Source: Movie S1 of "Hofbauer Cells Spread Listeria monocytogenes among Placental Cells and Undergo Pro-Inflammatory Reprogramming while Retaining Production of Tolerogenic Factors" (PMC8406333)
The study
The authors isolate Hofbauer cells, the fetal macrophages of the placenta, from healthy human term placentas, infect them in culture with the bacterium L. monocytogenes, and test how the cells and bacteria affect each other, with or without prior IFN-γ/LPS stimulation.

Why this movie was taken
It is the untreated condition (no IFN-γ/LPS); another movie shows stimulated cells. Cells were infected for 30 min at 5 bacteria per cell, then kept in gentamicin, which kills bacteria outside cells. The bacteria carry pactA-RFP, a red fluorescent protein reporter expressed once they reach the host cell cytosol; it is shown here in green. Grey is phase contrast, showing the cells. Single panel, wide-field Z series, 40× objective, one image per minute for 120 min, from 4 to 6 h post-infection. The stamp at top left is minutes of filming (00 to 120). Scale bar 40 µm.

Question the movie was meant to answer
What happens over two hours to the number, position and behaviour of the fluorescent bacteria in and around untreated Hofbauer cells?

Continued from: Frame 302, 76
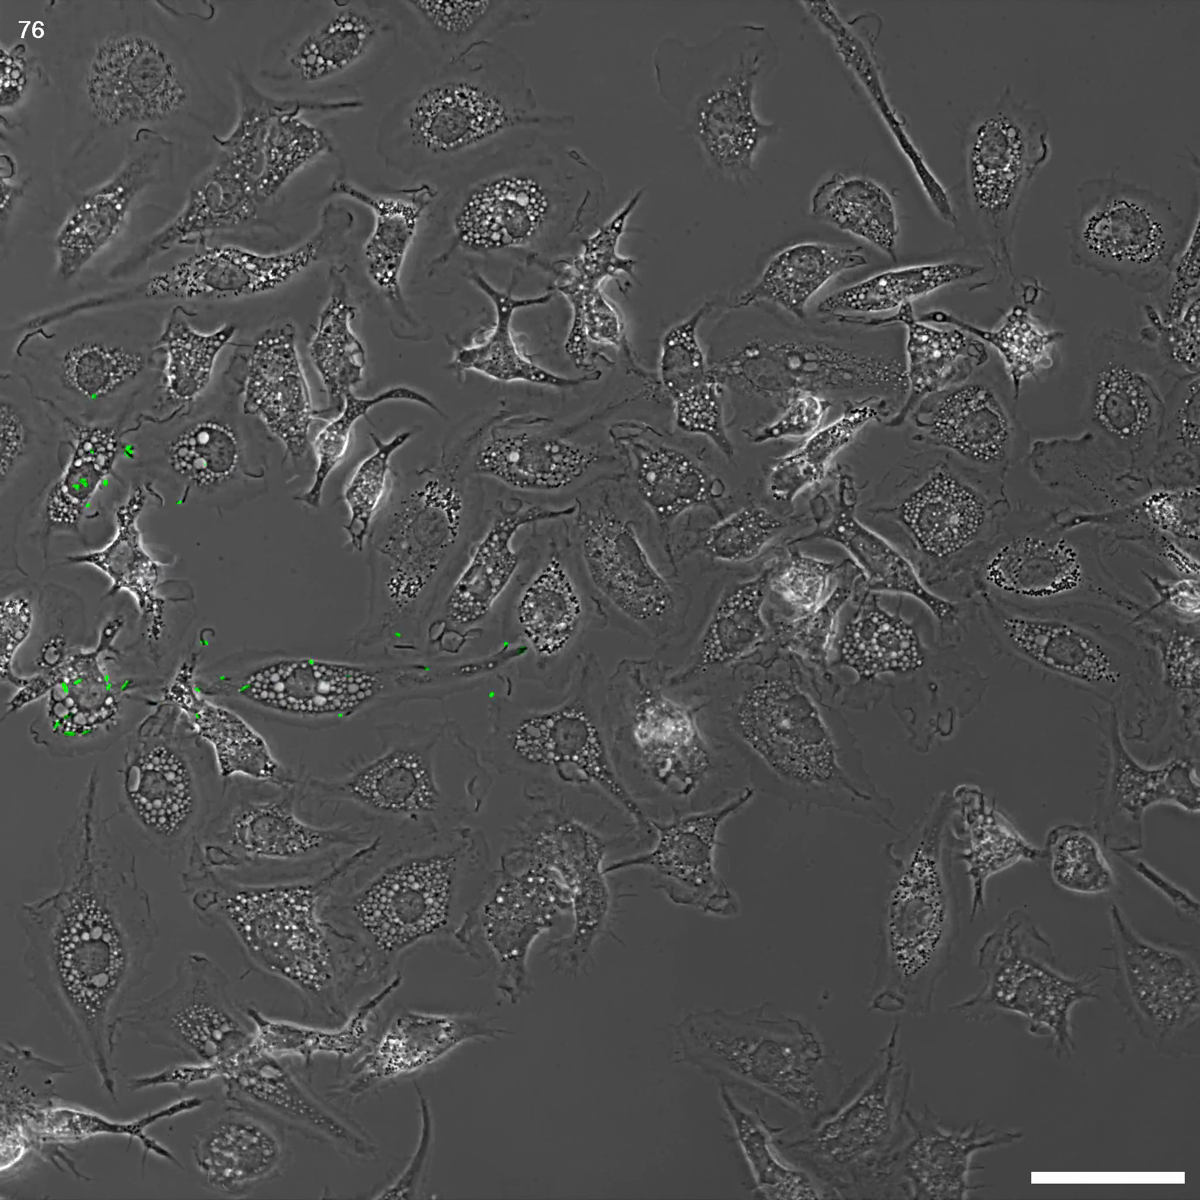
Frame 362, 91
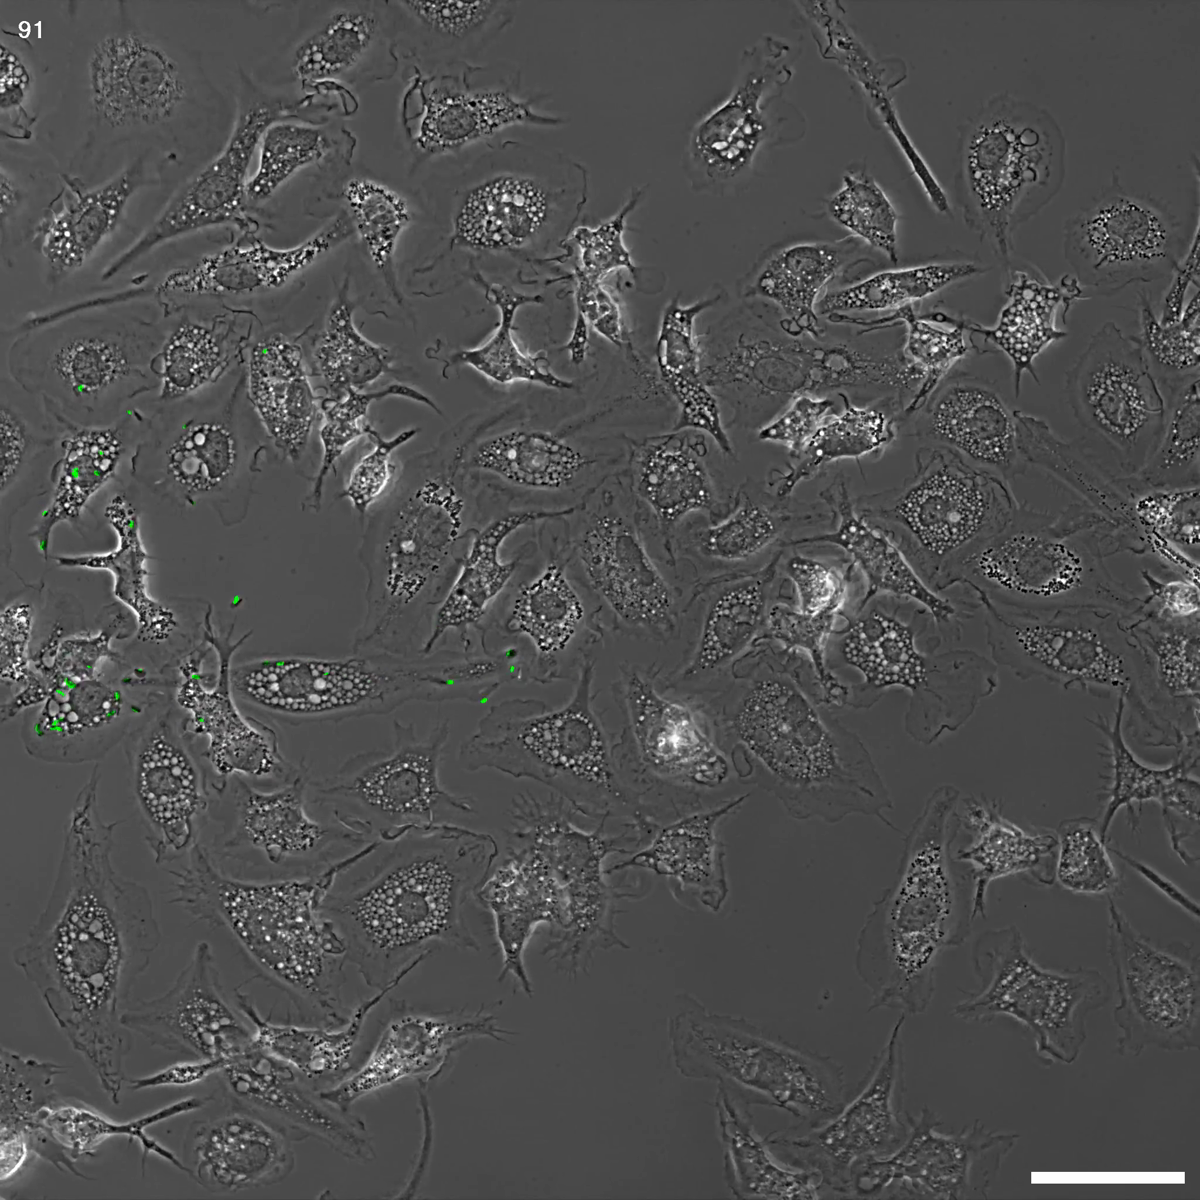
A ruffling macrophage that had only brushed bacteria before now appears infected. Signal at the slender cell's lower edge at 76 is followed at 77 by one in this macrophage's upper process, about 10 µm away, and from then to 91 it travels with the cell as process and body reshape. Uptake of a bacterium from the slender cell is the likeliest cause, though the crossing falls between frames.

Other candidates hold. The macrophage above the slender cell keeps its signal, and one beyond the large-vacuole host has a steady spot from about 79-80, after a rod had sat in the gap between them and moved along its margin.

The elongated macrophage's bacteria still fan out on both sides of its process, trailing dark, often curved strands; signal is back along it by 86, so many are probably held in thin host membrane. At 83 some reach the edge of the reporter-negative macrophage, but the contact is lost again, so this looks like probing rather than entry.

Beside the neighbour at its other end, the curling bacterium straightens out and moves into apparently cell-free space by 87-91 with a tail behind it. It therefore drove itself there, probably in a fine protrusion. Reporter area changes little, and heavily infected hosts remain intact.

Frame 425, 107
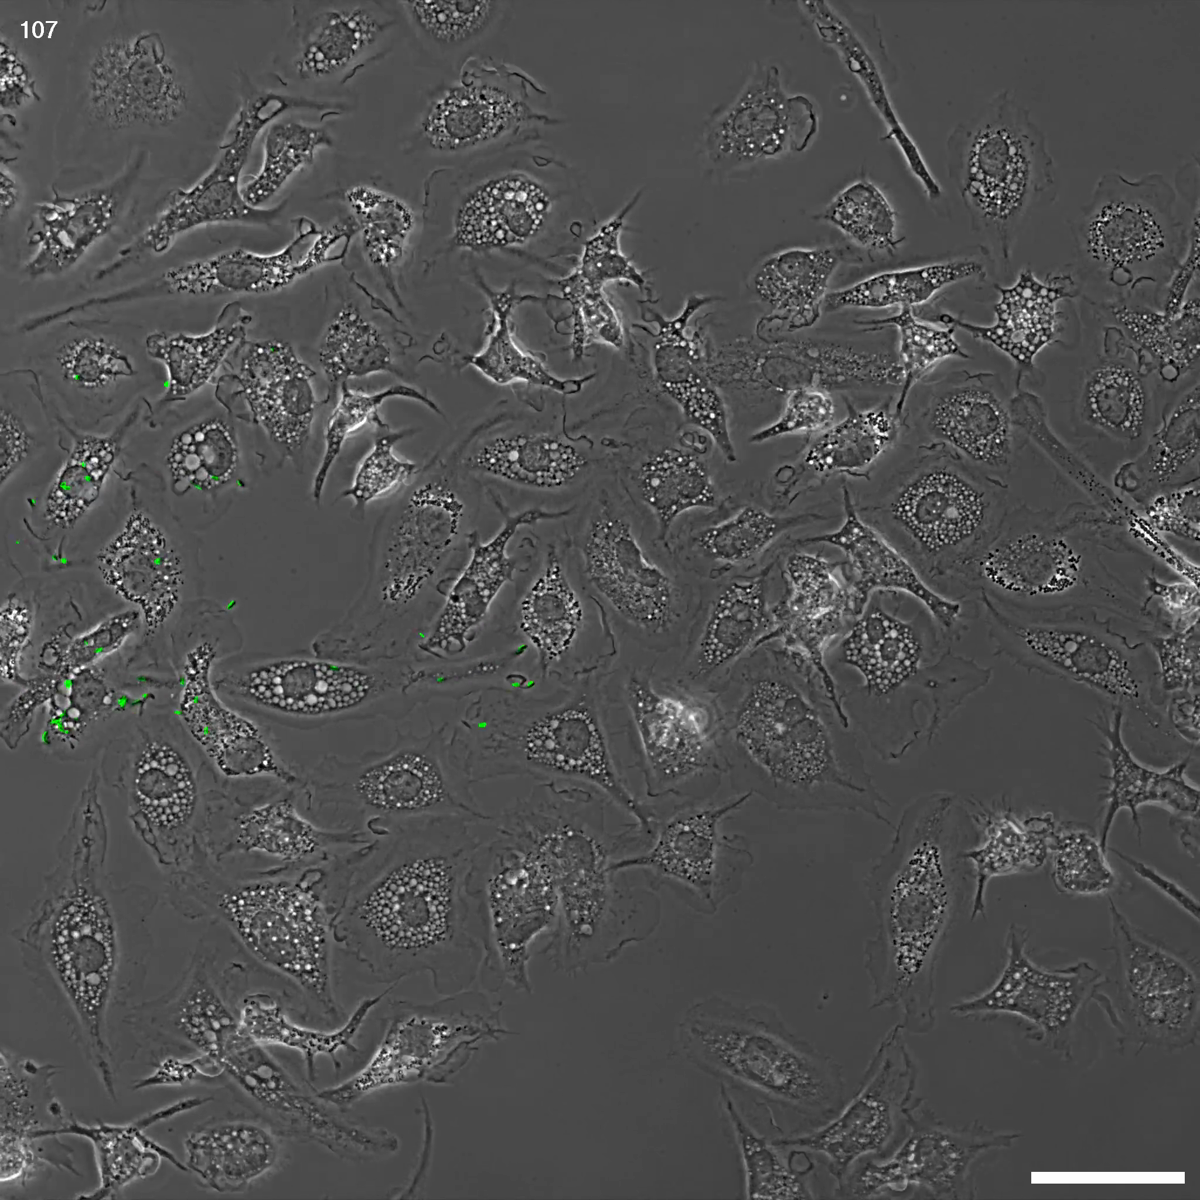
Infection now looks wider, because several macrophages hold signal persistently rather than being touched in passing. The ruffling macrophage spreads from a branched into a broad oval shape, and the single bacterium it has carried since 77 moves with its body throughout; other rods lie along its thin side process. The neighbour at the elongated cell's other end gains further signals beside the one it already held, from arrival or division. The macrophage adjoining the vacuolated host clearly carries two, and the one above the slender cell still has its own beside the nucleus. Protrusions engulfed by these cells would explain this, but uptake itself is not resolved.

The elongated macrophage's bacteria keep probing. At 93 a rod trailing a dark strand, probably its actin tail or a protrusion, reaches the macrophage above; at 96 another lies about 17 µm away on the opposite side. Later contacts also come and go, without clear entry.

By contrast, the rod that drove into cell-free space has lost its long tail and stays nearly still, as expected if its actin supply has been cut off.

Reporter area rises again, by about a fifth since 91, with the vacuolated host's clusters and the large-vacuole host both gaining signal, so bacteria are probably dividing as well as dispersing.

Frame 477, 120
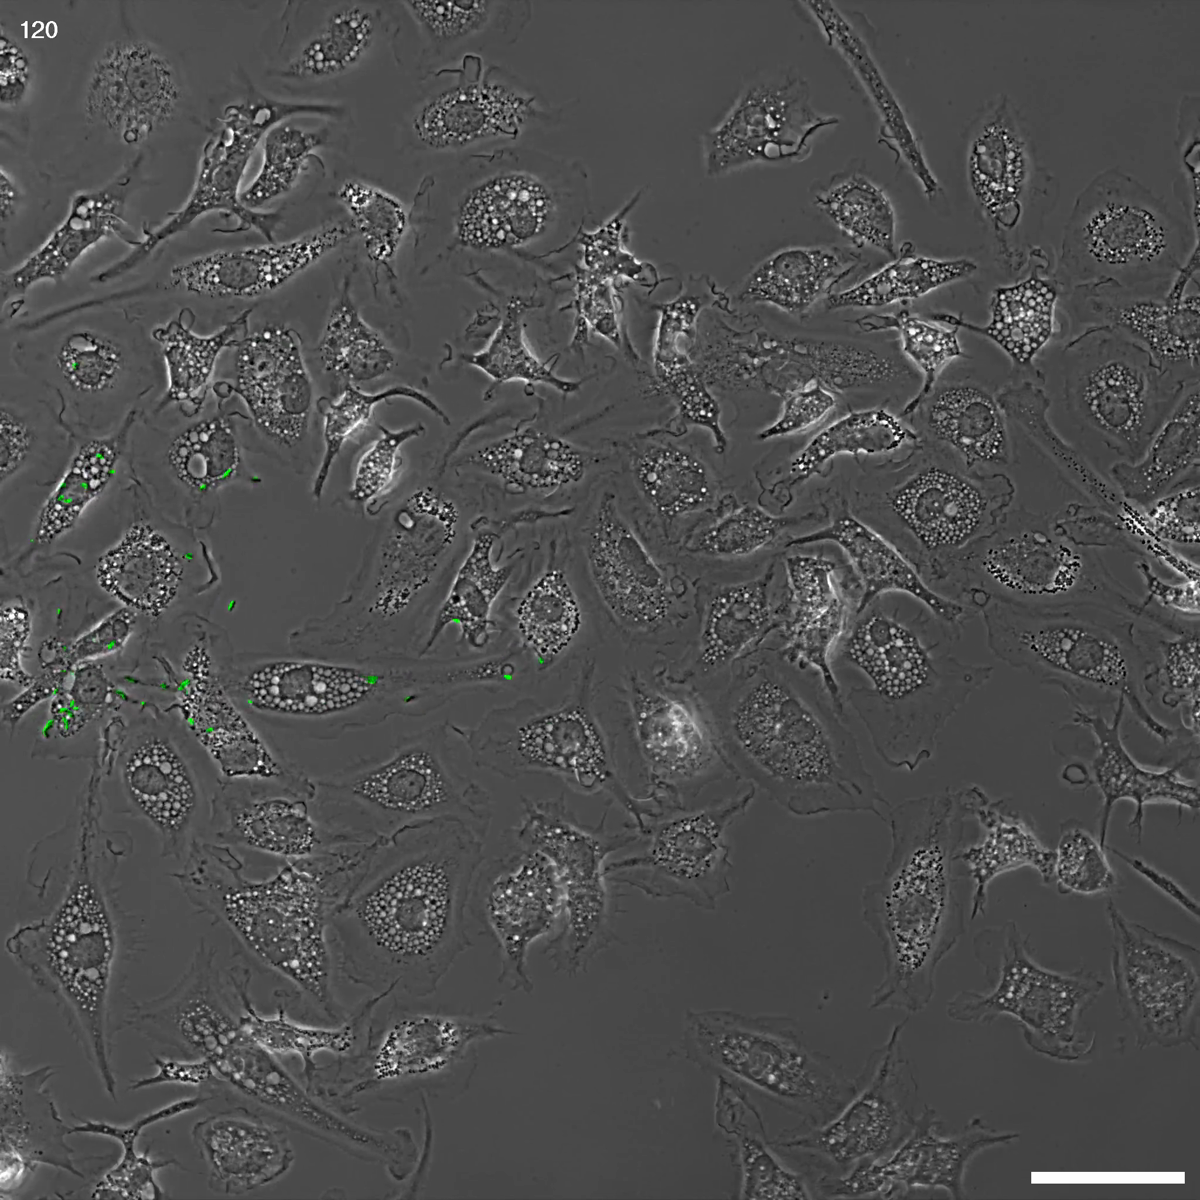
Actin-driven probing by the elongated macrophage's bacteria may now be seeding another cell. A rod reaches the tip of a macrophage flanking its process at 108, then follows that cell's left margin; at 120 a signal sits at the lower edge of its body, but this is one image and a surface position is not excluded. The next macrophage is approached again at its lower edge, once beside a dark, probably actin-rich strand, without clear entry. Another rod beside the process has a looped dark strand at 113, while signal collects where the host's body narrows.

Older candidates separate into kept and lost. The neighbour at the opposite end, the macrophage adjoining the vacuolated host and the one above the slender cell all keep signal, supporting infection. In the ruffling macrophage, after more than 30 minutes over the body, signal shifts past the granular edge into its thin margin from about 110, which could be a bacterium pushing out again. The cell-free rod is still stationary. The large-vacuole host now holds two or more bacteria.

Over two hours reporter-positive area and the number of signals have each grown about 2.5-fold, so bacteria multiplied as well as dispersed. Gentamicin and phagocytic uptake did not clear them, yet visible hosts stayed intact and most macrophages remained reporter-negative.

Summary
Hofbauer cells take up *Listeria*, but some bacteria reach the cytosol, where PrfA switches on *actA*; in other cells, ActA then recruits Arp2/3 to drive bacteria on actin tails. At 00, pactA-RFP marks bacteria in a minority of macrophages, one already trailing a dark strand, probably an actin tail. From 13 to 53, bacteria run down the elongated host's process, first at about 3-5 µm and later at 10-13 µm per minute, and stall at its tip. Between 60 and 76 this cluster disperses: some bacteria turn back, others leave sideways on dark strands. Meanwhile bacteria reach at least three neighbours and stay: the macrophage adjoining the vacuolated host (from 26-28), the one crossing the rear process (from about 40, after lying in a ruffle) and the one above the slender cell (from 58-60). Signals rise from about 14 to 35, with total reporter area growing 2.4-fold while each signal keeps its size, so bacteria multiply as well as disperse. Visible hosts stay intact and keep changing shape.

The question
Largely answered. Number rises about 2.5-fold over two hours, a doubling time near 90 minutes if it all reflects growth, similar to the roughly 80 minutes reported in epithelial cells (PMC11838505). New reporter expression, focus and arrivals from outside the field could contribute, and no single division was followed. Position widens from a few hosts to their neighbours, while most distant macrophages stay negative. Behaviour is mainly tail-trailing, probably actin-driven movement within hosts and into thin protrusions. Persistent signal in neighbours makes cell-to-cell spread likely, though no uptake vacuole is resolved. Outside cells, one rod drifts across the dish at 57-73, and another drives into cell-free space by 91, then stops. Untreated cells do not clear this population by 6 h. In the stimulated-cell movie, which starts with more bacteria, reporter area stays roughly flat while signals rise modestly; one field of each cannot establish the effect of stimulation.

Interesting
1. Bacteria stall at a process tip (34-60), then reverse or veer sideways. Membrane tension may limit exit. The stall is clear, its cause a guess. Membrane and actin labels, an ActA mutant and altered membrane tension would test it.

2. Long contact at that tip gives no clear transfer, whereas the crossing neighbour gains a lasting bacterium after one lies within its ruffle at 36-42. The recipient's ruffling, more than contact, may decide spread. Confidence is moderate, with few events. Blocking ruffling in differently labelled recipient cells would test it.

3. Many reporter-negative macrophages change from spiky or rounded at 00 to flatter, with granules and vacuoles around the nucleus, by 64-120. The trend is fairly clear, its cause unknown: recovery from handling, bacteria held unseen in phagosomes, or signals from infected neighbours. Uninfected controls, conditioned medium and a constitutive bacterial label would distinguish these.

